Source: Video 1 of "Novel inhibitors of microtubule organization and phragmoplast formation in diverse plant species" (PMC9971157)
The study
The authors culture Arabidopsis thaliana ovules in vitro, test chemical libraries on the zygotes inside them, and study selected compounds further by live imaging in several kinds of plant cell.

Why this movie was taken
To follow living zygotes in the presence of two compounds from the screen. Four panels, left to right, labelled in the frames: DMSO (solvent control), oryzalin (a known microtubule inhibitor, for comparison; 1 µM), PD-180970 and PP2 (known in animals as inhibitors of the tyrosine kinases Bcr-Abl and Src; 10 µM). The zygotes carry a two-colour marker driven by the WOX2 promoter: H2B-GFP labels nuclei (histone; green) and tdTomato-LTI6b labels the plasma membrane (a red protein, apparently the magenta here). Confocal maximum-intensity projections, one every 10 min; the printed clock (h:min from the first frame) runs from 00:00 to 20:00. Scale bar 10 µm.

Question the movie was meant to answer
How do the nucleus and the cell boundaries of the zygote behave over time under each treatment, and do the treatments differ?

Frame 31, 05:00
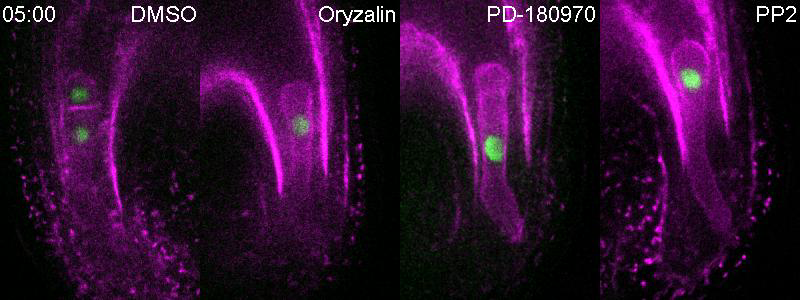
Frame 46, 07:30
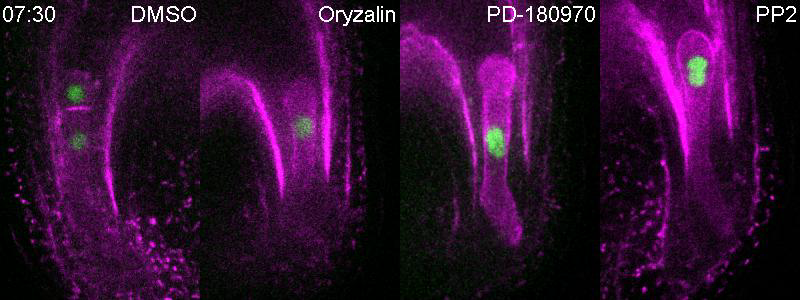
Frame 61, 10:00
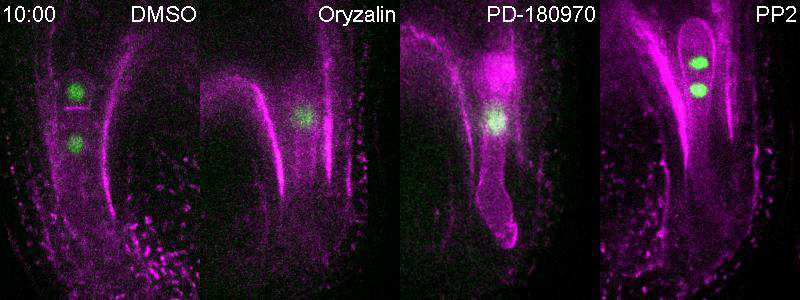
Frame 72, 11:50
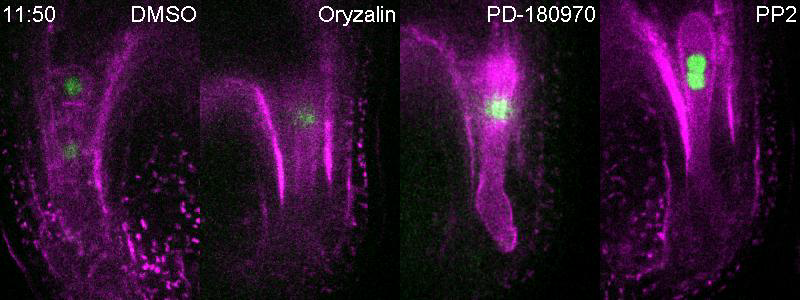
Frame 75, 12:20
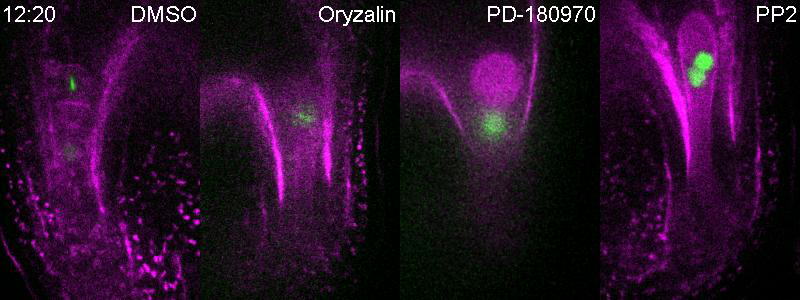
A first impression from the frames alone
Two nuclei in one undivided cell pool their chromosomes on a single plate and separate them again. Seen: two distinct H2B-GFP nuclei (08:20-09:30) are replaced by one broad transverse plate (09:40), then by two sets along the cell axis (09:50). Inference: shared cytoplasm synchronized both nuclei and one bipolar array collected both chromosome complements, so each new set is probably tetraploid. The zygote appears able to scale up and organize a double chromosome load within about one frame interval, in a cell that had just failed cytokinesis. Two parallel spindles lying side by side or one behind the other in the projection would look similar.

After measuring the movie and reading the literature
Two nuclei in one cell share one division
In the one plant zygote filmed with a drug that stops its dividing wall, two separate nuclei condensed together, one wide chromosome plate appeared, and two nuclei came out again.

This rests on one cell: the only PP2 zygote in the movie, dividing its nucleus twice without a visible wall. The tests that would decide spindle number and ploidy (tubulin, z-stacks, centromere or DNA labelling, more zygotes) cannot be run on these files.

What is seen is clear. The first mitosis is ordinary: a plate at 00:30-00:40, then two chromosome sets. The nuclei then overlap in projection for hours, which could be read as fusion, but at 09:20 they are separate, equal in area and 27 pixels apart. At 09:30 both condense in the same interval. At 09:40 a single transverse bar lies between their former positions, wider than the first plate (22 against 14 pixels). At 09:50 there are two near-equal flat sets, which round up into two nuclei. Neither the bar nor the sets has a two-peaked profile, and the pair later rotates without exposing further lobes. Frames are not repeated.

The best reading for this cell is that both nuclei entered mitosis in step and one bipolar spindle collected both complements. Seen are the synchrony, the single plate in projection and the two products; the single spindle, the role of shared cytoplasm and tetraploidy are inferred. Some measurements limit the claim. The plate is larger than the first at every threshold, but the ratio runs from 1.83 to 3.9, so 'double' is not calibrated. Each nucleus before the second mitosis is smaller than the original zygote nucleus, so full replication is unproven. Two overlapping parallel spindles remain possible. 'Scaling up within one frame' is not established; there was only no visible delay.

None of four other movies opened shows a binucleate PP2 cell dividing again (0 of 4), mostly because they end early, so the event is neither repeated nor contradicted.

The paper prints the 09:40 plate in Fig. 1G, marked as a spindle, but its text speaks of 'two accompanying nuclei or one fused nucleus'. Figs 3, S1, S2 and S9 show first divisions or paired nuclei, not a joint second mitosis.

The kind of event is known. In moss, multinucleate cells left by failed cytokinesis formed a single spindle in 10% or 25% of cases, and plants with doubled DNA were regenerated. Cytokinesis-defective Arabidopsis embryos contain multiple, often polyploid nuclei, an end state this event could help explain. What is left as new is one live example in a flowering-plant zygote whose nuclei had not fused beforehand.

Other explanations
1) Two parallel spindles side by side or stacked in z, with sets rejoining into two nuclei: about 15%. For: wider plate, maximum projection; depth overlap cannot be excluded. Against: no gap in plate or anaphase sets, no four sets at frame 60, no extra lobes on rotation.
2) Nuclei fused in interphase, then ordinary mitosis: under 3%. For: overlap at frames 17-33 and the paper's 'one fused nucleus'. Against: two separate nuclei at frames 54-58. Partial bridging earlier cannot be excluded.
3) Only one nucleus divided and the other left the imaged volume: under 3%. For: threshold dependence makes plate size weak evidence. Against: both condense at frame 58, and no third nucleus returns while the signal is good.
4) Chance overlap of two interphase nuclei: excluded; two round nuclei 18-20 px across cannot project as a 12-px-thick bar.
5) Spliced or repeated frames: not supported.

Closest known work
Nearest: PMC6433463 (opened), Kozgunova et al. 2019, moss. Multinucleate apical cells left by failed cytokinesis entered the next mitosis 'by forming a single spindle' in 10% or 25% of cells (n=43, 25), with DNA measurements and plants of doubled DNA content regenerated. Same: separate nuclei in one cell after failed cytokinesis share one spindle. Differs: haploid moss protonema, SKA1 RNAi not PP2, tubulin imaged. Left as new: one flowering-plant zygote, seen with a histone marker only.
PMC4712874 (opened): Arabidopsis embryo cytokinesis mutants with multiple, often polyploid nuclei; compatible end state, no live joint mitosis in the passages read.
PMC9971157 (source, opened): plate printed, event not described.
PMC5807348 (opened): cold-induced binuclear Arabidopsis spores; no joint mitosis in the passages read.
PMC5438690 (opened): binucleate tumour cells; no merging plate in the passages read.
PMC5509662 (abstract only): parallel and fused spindles in poplar meiosis II.
From memory only: joint mitoses of binucleate root and tapetal cells are classical cytology; the searches did not return them, so even the remaining novelty may be smaller.

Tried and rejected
- H2B-GFP total as a DNA measure: rejected; it rises from about 37,000 to 105,000 between frames 1 and 54, drops at metaphase under thresholding, and clips.
- Plate area as a measure of doubled chromosomes: the ratio runs 1.83-3.9 with threshold, so only 'larger' is kept.
- Nuclear area as a ploidy measure: sets and nuclei after the second mitosis are larger at matched age (frames 0-3 after anaphase 230-330 against 101-205 px), but the label is brighter, and the pre-mitotic nuclei are smaller than the zygote's; inconclusive.
- Two-peaked profiles as a sign of two spindles: none; depth overlap not tested.
- Hidden micronuclei or extra sets at a low cutoff: none, while the same measurement finds the first-mitosis sets and, in DMSO frame 76, two apical sets plus the basal nucleus.
- Second spindle in V9 PP2: none found.
- Literature: 9 searches (a check and 31 on zygotes and tapetum).

